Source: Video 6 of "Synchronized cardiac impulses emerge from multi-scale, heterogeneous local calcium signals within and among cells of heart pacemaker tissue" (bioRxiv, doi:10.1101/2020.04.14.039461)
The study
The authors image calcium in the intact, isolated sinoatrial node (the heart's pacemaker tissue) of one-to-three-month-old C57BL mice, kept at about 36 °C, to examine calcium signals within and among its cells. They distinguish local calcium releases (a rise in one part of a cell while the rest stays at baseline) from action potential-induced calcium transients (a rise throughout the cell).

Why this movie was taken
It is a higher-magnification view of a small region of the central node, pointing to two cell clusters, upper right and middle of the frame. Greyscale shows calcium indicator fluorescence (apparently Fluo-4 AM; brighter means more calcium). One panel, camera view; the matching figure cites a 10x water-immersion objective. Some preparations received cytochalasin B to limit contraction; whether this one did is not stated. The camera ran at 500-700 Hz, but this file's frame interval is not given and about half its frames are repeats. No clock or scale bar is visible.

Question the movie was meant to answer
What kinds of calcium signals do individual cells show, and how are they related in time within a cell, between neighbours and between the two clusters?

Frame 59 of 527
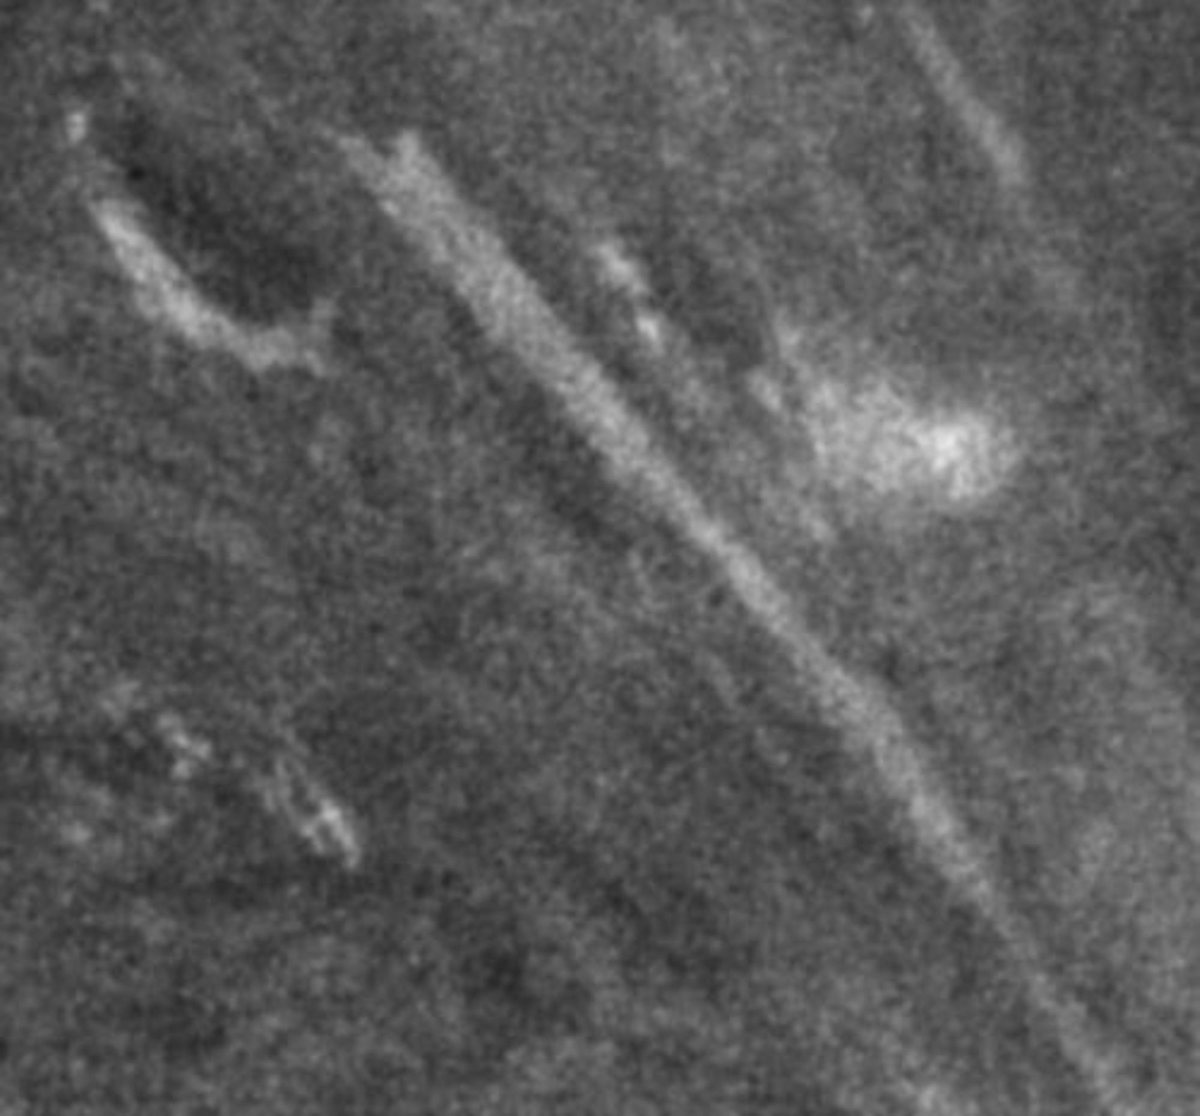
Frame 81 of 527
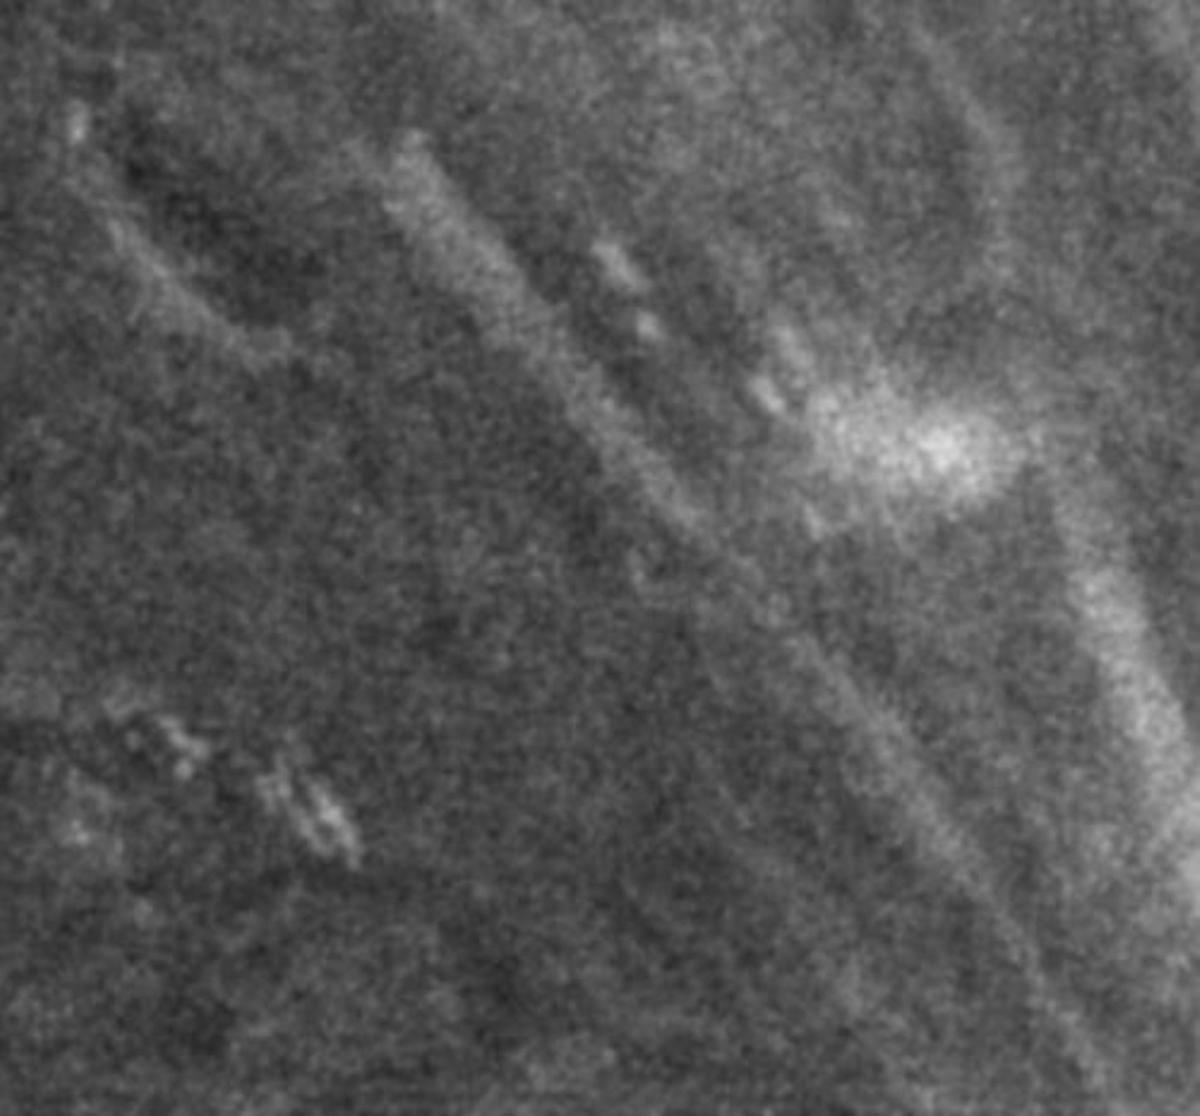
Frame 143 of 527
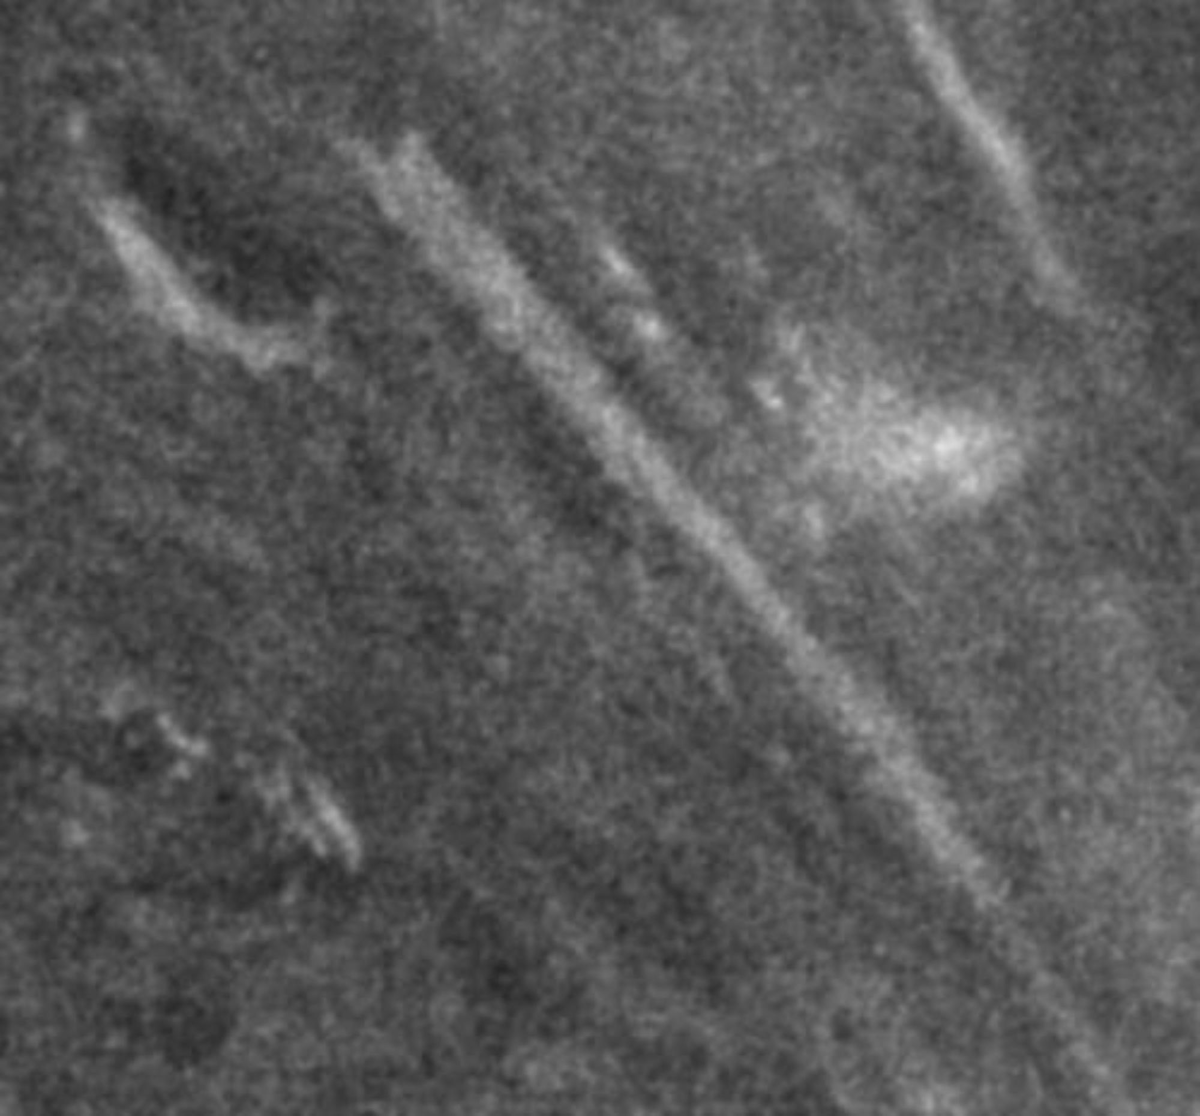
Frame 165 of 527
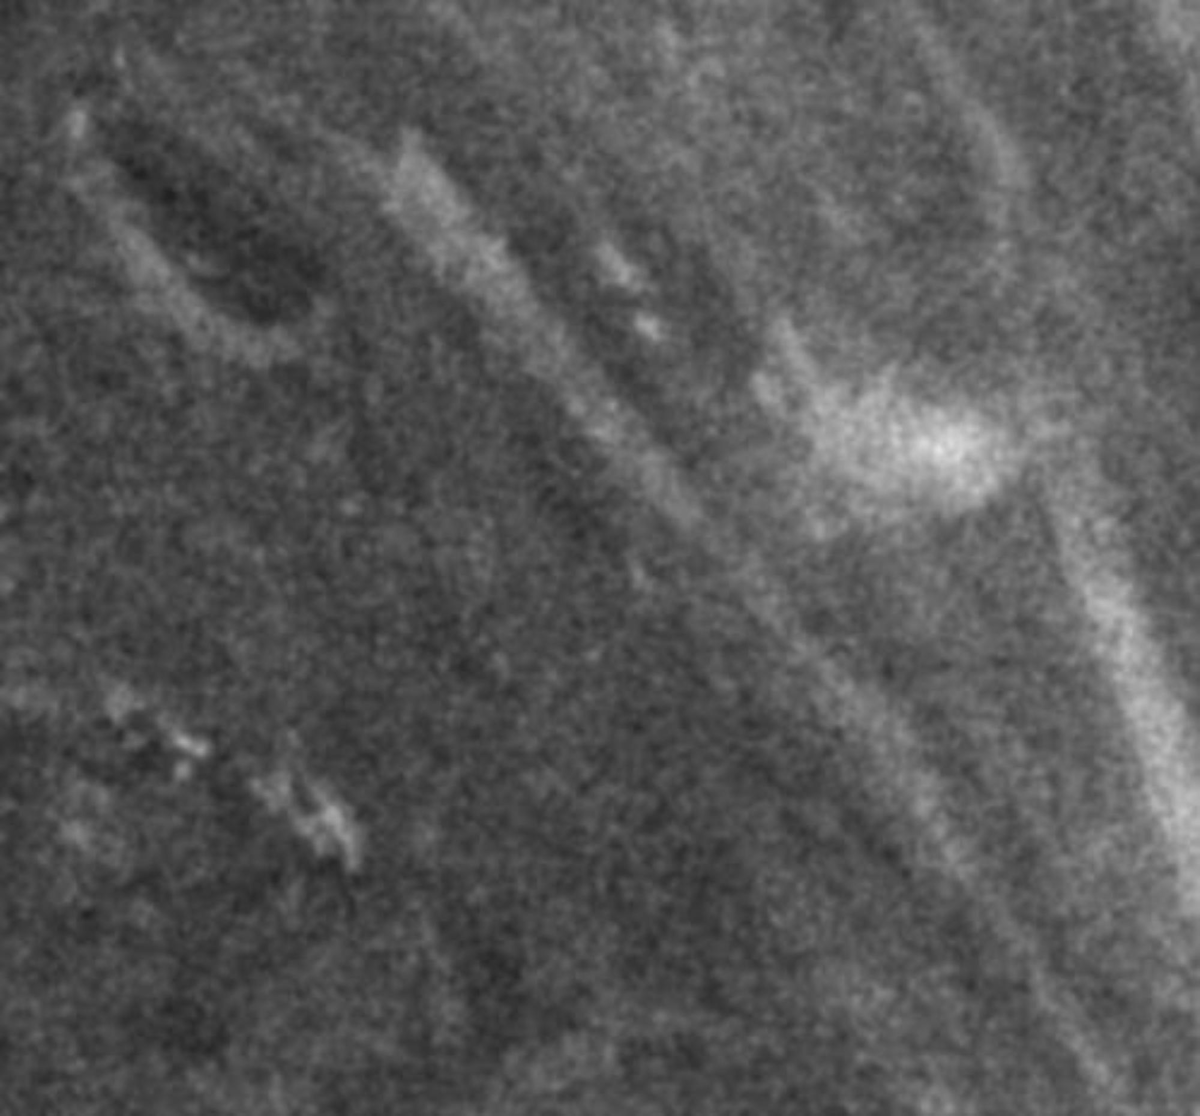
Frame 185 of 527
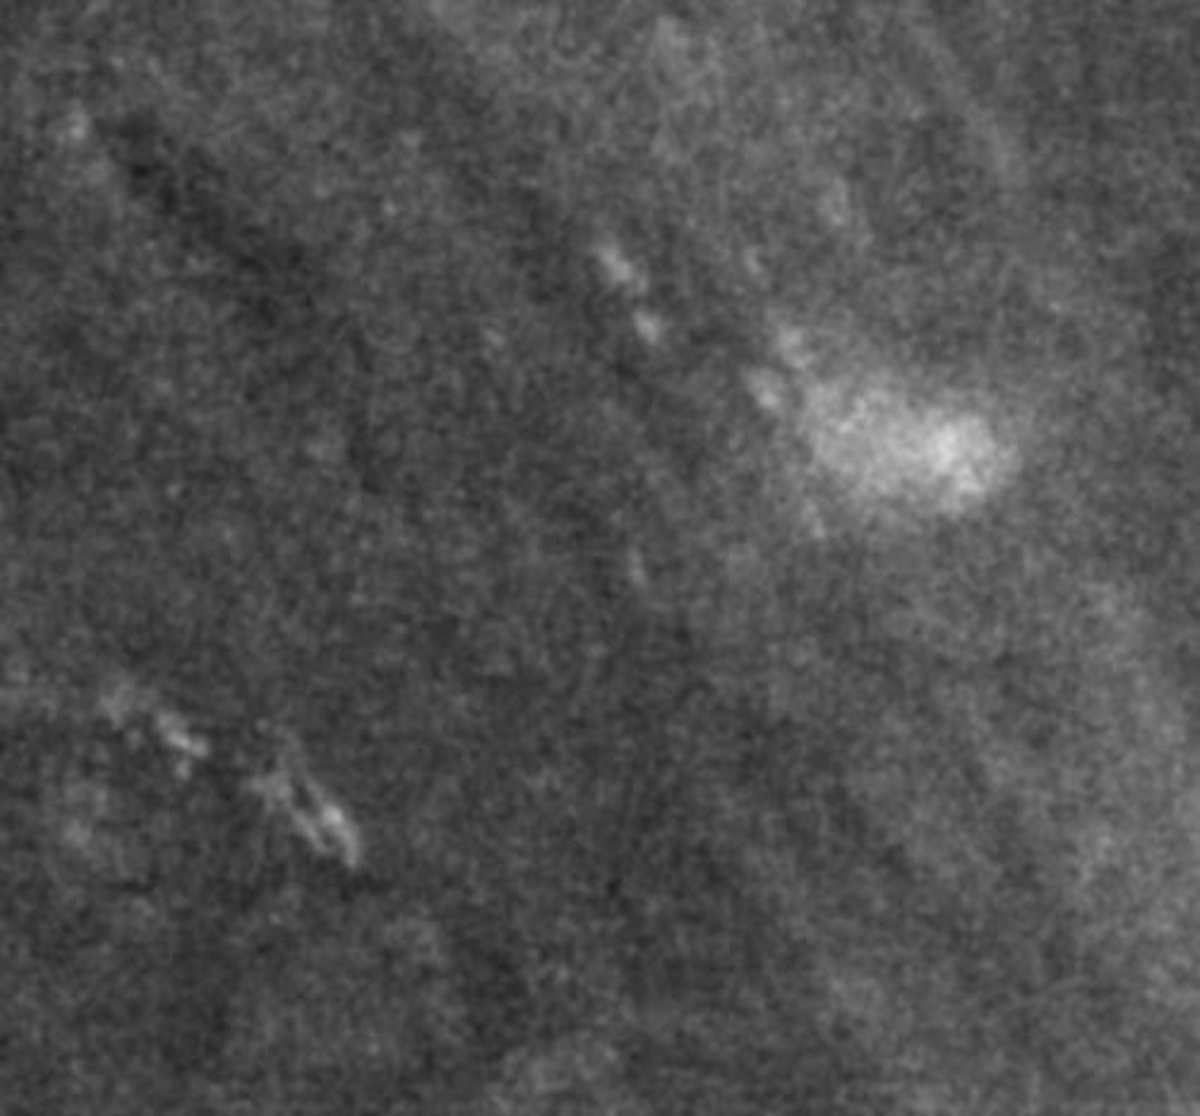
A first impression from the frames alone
Two nearby groups run close to two to one, but their phase slips. Frames: the strand beyond the patch fires twice per central firing (every 42 to 45 against 83 to 87 frames). Its delay after the central firing grows from about 9 to 19 frames, with a smaller last step. Inference: fixed conduction with alternate-beat block would hold the delay constant, so weakly coupled or independent pacemakers fit better. The small last step might be slowing toward locking, which six cycles cannot show.

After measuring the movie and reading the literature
Neighbouring heart pacemaker groups keep separate, drifting time
In mouse pacemaker tissue, one group of cells flashes almost, but not exactly, half as often as a network beside it, and their relative timing slides over the six cycles filmed, so the fast network does not appear to set the slow group's beat one-for-one or at a fixed two-to-one.

The sinoatrial node is usually thought to beat as one because its cells pull each other into a common period. No electrical record, coupling block or long recording exists for this clip, so cause is not tested; what follows is timing.

The central strand and its neighbours fire six times, every 83-87 frames. The strand beyond the bright patch fires twelve times, every 42-45. The ratio is 1.95, and the delay from each central firing to the next right-hand firing rises on 5 of 5 steps, from 9.6 to 19.5 frames, with error near 0.04 frame. A separate top-right corner area on the fast rhythm gives the same delays. Constant delay with realistic jitter is rejected. The first reader's observation is confirmed, but 'slip' overstates it: the phase moves about a fifth of a fast cycle.

The interpretation is partly supported. Fixed 2:1 block would hold the delay, and Wenckebach-type block would lengthen the fast-to-slow latency, which here shortens from 33 to 25 frames. Block with slowly changing latency remains possible in this clip. Two of five other movies show a slow rhythm passing through the whole cycle of a faster neighbour: Video 2 (ratio 1.76) and Video 4 (1.81). Other results count against generalising. In Video 2, 27 of 31 regions follow the network, and of four slow regions one is locked and one partly locked. So unlocked groups are local, not the rule.

The small last step is weak evidence for approaching lock: both groups lengthen in that window (86.6 and 44.8 frames), and the step is within scatter. Weak coupling is neither shown nor excluded. Fast intervals containing a slow firing are slightly longer in all three movies (43.4/42.6, 53.2/53.0, 45.2/44.9), but the difference is not significant here and too small to judge elsewhere; slow intervals do not depend significantly on phase. Calling both groups pacemakers is inference; the fast rhythm covers a wide area almost at once, as a conducting network would. A third strand fires irregularly, tied to neither.

The paper says the two clusters are out of phase, lists cells at 8.1, 4.7 and 3.7 Hz, shows 4 and 7.3 Hz peaks in one region, and invokes weakly entrained oscillators. Fig 7 never traces the fast strand. Drift follows arithmetically from unequal rates, so the addition is a measured ratio and drift for one pair: a new case of a known kind. Hundreds of cycles, with and without a coupling blocker, would separate independence from weak coupling.

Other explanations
(1) Weak coupling without locking (about 0.35, part of the main reading). For: C intervals covary with concurrent R pairs (r=0.79, n=5); R intervals containing a C firing are longer, 43.38 (n=6) against 42.59 (n=5), p=0.09, or 0.17 without the last; C interval against phase R2=0.88, p=0.15, n=5. Against: Video 2 53.22 against 52.97 and Video 4 45.24 against 44.91, same sign but tiny and untested; phase-interval p=0.45 and 0.27. Shared slowing or scattered light could do the same.
(2) Slowing toward 2:1 locking (about 0.1). The small last step (0.58) favours it; but both groups lengthen in that window (86.6 and 44.8), steps have SD 0.94 around 1.97, and 1 pair each in Videos 2 and 4 passes through every phase.
(3) 2:1 block with fixed latency (under 0.03): excluded here by the drift.
(4) 2:1 block with latency that changes slowly (about 0.1): cannot be excluded from this clip; Videos 2 and 4 show only that other slow groups are not blocked in this way, and Video 2's locked slow region shows locking can occur.
(5) Unseen third driver with changing conduction (about 0.05).
(6) Imaging artefact (under 0.02): two R areas and three C areas agree.

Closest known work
Nearest: the source preprint 10.1101/2020.04.14.039461 (opened), same movie, reports different rates and out-of-phase clusters. What is left as new is only the measured ratio of 1.95 and the cycle-by-cycle drift. PMC9665107, its published version: tried, not available, so drift could be reported there. PMC9780451 (opened, passages): reviews nodal communities with different rates and rhythms, weak coupling in its model; no drift measured. PMC7641277 Fenske 2020 (opened, passages): imaging of firing and nonfiring cells, phasic and tonic entrainment; not two drifting groups. PMC8259512 Grainger 2021 (opened, passages): 4.0 and 1.4 Hz in superior and inferior isolated myocytes; not neighbours in tissue. PMC13037587 (opened, passages): discusses entrainment and stochastic resonance. PMC9750028, PMC9091312: abstracts only. Jalife 1984: cited there, not read.

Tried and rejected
Repeated or inserted frames near the shared slowing at 453-478: none found beyond the upstroke. Lengthening of R by a C firing: p=0.09 and 0.17 here; small same-sign differences in Videos 2 and 4. An earlier statement that Video 4 shows the reverse is withdrawn: better onsets give 45.24 against 44.91. Dependence of the slow interval on phase: p=0.45, 0.27, 0.15. Top-right strand as a subharmonic: phases scattered. Video 2 orange strand as 2:1 locked: depends on detection setting. Video 6 block census: 197 C-locked, 55 R-locked, 55 other blocks, the listed ones mainly at the top-right strand; a block count, not cells. Frame interval: Fig 7C suggests about 1.9 ms per frame (R near 12 Hz), an 8.1 Hz network about 2.9 ms; unresolved, so results stay in frames.

